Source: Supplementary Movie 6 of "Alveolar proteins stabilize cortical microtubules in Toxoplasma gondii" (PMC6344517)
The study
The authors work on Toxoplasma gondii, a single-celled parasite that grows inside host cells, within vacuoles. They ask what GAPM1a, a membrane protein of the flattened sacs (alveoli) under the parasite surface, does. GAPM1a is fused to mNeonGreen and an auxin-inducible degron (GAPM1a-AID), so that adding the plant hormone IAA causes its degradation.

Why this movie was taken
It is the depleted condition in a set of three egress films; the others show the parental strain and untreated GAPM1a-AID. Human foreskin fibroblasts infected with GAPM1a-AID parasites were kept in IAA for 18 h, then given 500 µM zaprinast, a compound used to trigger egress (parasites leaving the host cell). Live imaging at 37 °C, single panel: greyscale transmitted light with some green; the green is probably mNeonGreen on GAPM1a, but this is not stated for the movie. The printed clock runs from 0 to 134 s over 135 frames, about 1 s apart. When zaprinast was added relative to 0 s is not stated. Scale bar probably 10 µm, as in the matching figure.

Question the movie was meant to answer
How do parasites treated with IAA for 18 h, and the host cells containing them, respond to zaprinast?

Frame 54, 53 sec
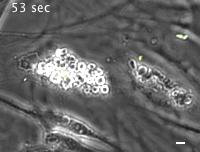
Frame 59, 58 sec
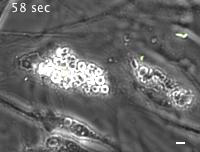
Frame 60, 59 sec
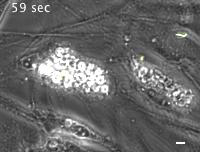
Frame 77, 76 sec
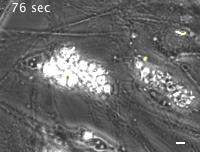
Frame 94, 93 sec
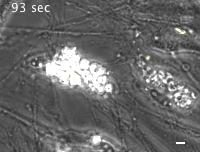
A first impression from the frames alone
A round body brightens for several seconds and then disappears between two consecutive frames. Seen: the two bodies at this end become brighter over frames 66 to 77. Earlier tracking places the loss of one between frames 77 and 78 with the surroundings unchanged, and frame 81 shows only faint rings there. Inference: brightening followed by abrupt loss resembles swelling and rupture of a parasite or small vacuole with too little pellicle support. A jump out of focus or detachment into the medium remains possible.

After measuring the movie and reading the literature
One parasite body vanishes; its neighbour then fades
In one host cell holding parasites that lack a support protein, one rounded body brightened and then lost its bright image within one frame, and a body next to it began fading from that same frame over about ten seconds, as if the first had burst and the second had leaked, though no dye was there to prove it.

The decisive tests, entry of an impermeant dye and loss of a cytosolic marker, cannot be made on these films, and the event happens once. The reading below is bounded by that.

The first reader's event is real. In the neighbouring host cell a round body, phase-dark at about 40 s, turns bright as other bodies in this film do. Its core falls from 238 to 118 between frames 77 and 78, a smoothed step of -103 against a frame-to-frame SD near 1. It is the film's strongest unpaired loss, confined to the disc and its halo, with focus, drift and frame continuity ordinary. Nothing of like brightness appears elsewhere, nothing returns by frame 135, and faint streaks remain.

The first reader missed a second change. A body 8.5 px away, brightening until then, turns at frame 78 and fades with a time constant of 10.7 s by the film clock. It is one of three bright peaks within 9 px; the other two lose the halo and then stay level or nearly so. A whole-film search for slow fades found this body alone in Movie 6, but also one site in each control. Those two look like parasites reorienting, moving off or entering a cell. Fading by itself is therefore not special. What stands out is its start in the same frame as the neighbour's loss.

I favour lysis of the first body with leakage from the second. Loss of optical contrast is seen; loss of cytoplasm is inferred. The route is untested. Sister parasites are known to exchange soluble protein within tens of seconds, and rounded multinucleate masses form after 18 h of depletion. Mechanical damage, or slow tilting after a neighbour detached, remains possible.

Swelling before the loss is not established, because saturation and brightness widen any outline. That weak pellicle support caused the loss is also untested. None of the eight strongest apparent losses in each control was a body vanishing in place, but those scenes are crowded, and the other peaks measured in this host cell persist. The paper's finding of smaller, denser parasites fits fragility, not swelling.

The paper uses this film to show that immobile depleted parasites still lyse host cells; I found no mention of parasites lysing, and Fig. 3d shows the field without marking the event. The nearest opened work is the FRAP study of connected sisters; weakened Plasmodium ookinetes dying in hypo-osmotic shock make fragility plausible. What is left as new is one candidate case of linked loss, worth a dye-uptake test.

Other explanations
(1) Jump out of focus or detachment into the medium, about 0.14. For: one-frame loss; a floating object does cross the field at f123-135. Against: no new disc or defocused ring (largest rise within 25 px at f78 +9; no positive ring). The neighbour's fade needs an extra cause, such as slow tilting after the first body lets go, which these films cannot exclude.
(2) Rotation of a parasite standing on end. For: repeated one-frame disc losses in the parental film (Movie 4, f95-96 and f99-100) and a thin streak left here. Against: in controls a bright crescent remains and the disc returns within frames; here the remnant is faint, immobile and does not recover in 57 s. About 0.05.
(3) A small vacuole, host vesicle or bleb rather than a parasite: cannot be excluded without a marker, though the body lies in the row of phase-dark bodies. About 0.1, inside the lysis reading.
(4) Tilt or refocus of body 1 by itself. For: the one slow fade found in each control looks like a parasite reorienting, moving off or entering a cell. Against: onset in the same frame as the neighbour's loss; no such movement seen in body 1. About 0.15.
(5) Independent death of two bodies: about 0.1.
(6) Splice, repeat, focus step, display change: excluded at f77-78.

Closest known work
Nearest opened: PMC5477499 (passages): tachyzoites of one vacuole exchange soluble GFP through a basal connection; FRAP recovers in about 1 min while neighbours lose signal. Same: content passes between sisters over tens of seconds. Differs: bleaching, not rupture, in intact wild type. What is left as new: one candidate instance of a body's abrupt loss followed by a neighbour's fade, in depleted parasites.
PMC5375643 (opened, passages): F-actin-dependent exchange, FRAP recovery from about 20 s; cites membrane connections persisting until egress. No rupture in the passages read.
PMC5388192 (opened, passages): Plasmodium ookinetes with weakened alveolin anchoring swell and die more in hypo-osmotic shock. Same: weaker pellicle, more death. Differs: organism, protein, imposed shock.
PMC6344517 (source, opened): same film; host lysis by immobile depleted parasites, not parasite lysis.
PMC13175489, PMC11421793 (opened, passages): loss of IMC1 or IMC6 gives swollen, rounded parasites; no live bursting in the passages read.
PMC6785269 (abstract only): CAP-deficient parasites stay connected though communication is defective.
Nine searches returned no live record of one parasite lysing and its neighbour draining; the search covers titles and abstracts only.

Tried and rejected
Splice or repeat, focus step or stage jump at f77-78: rejected. Reappearance elsewhere: none. Halo loss as the whole cause of body 1's dimming: rejected. General fading or drift: rejected, most other bodies brighten. Swelling before loss: not provable; two control bodies that brightened little did not widen, but body 1 and body 2, which brightened most, did. Slow fades unique to the depleted film: rejected, one site in each control. The first fade detector found 0 in Movie 6, missing the known case, so its counts were discarded; the second was tuned on that case, so it gives a base rate and not independent proof. Both detectors are weak in crowded moving parasites and blind in the saturated large vacuole, so no rate per parasite is claimed.

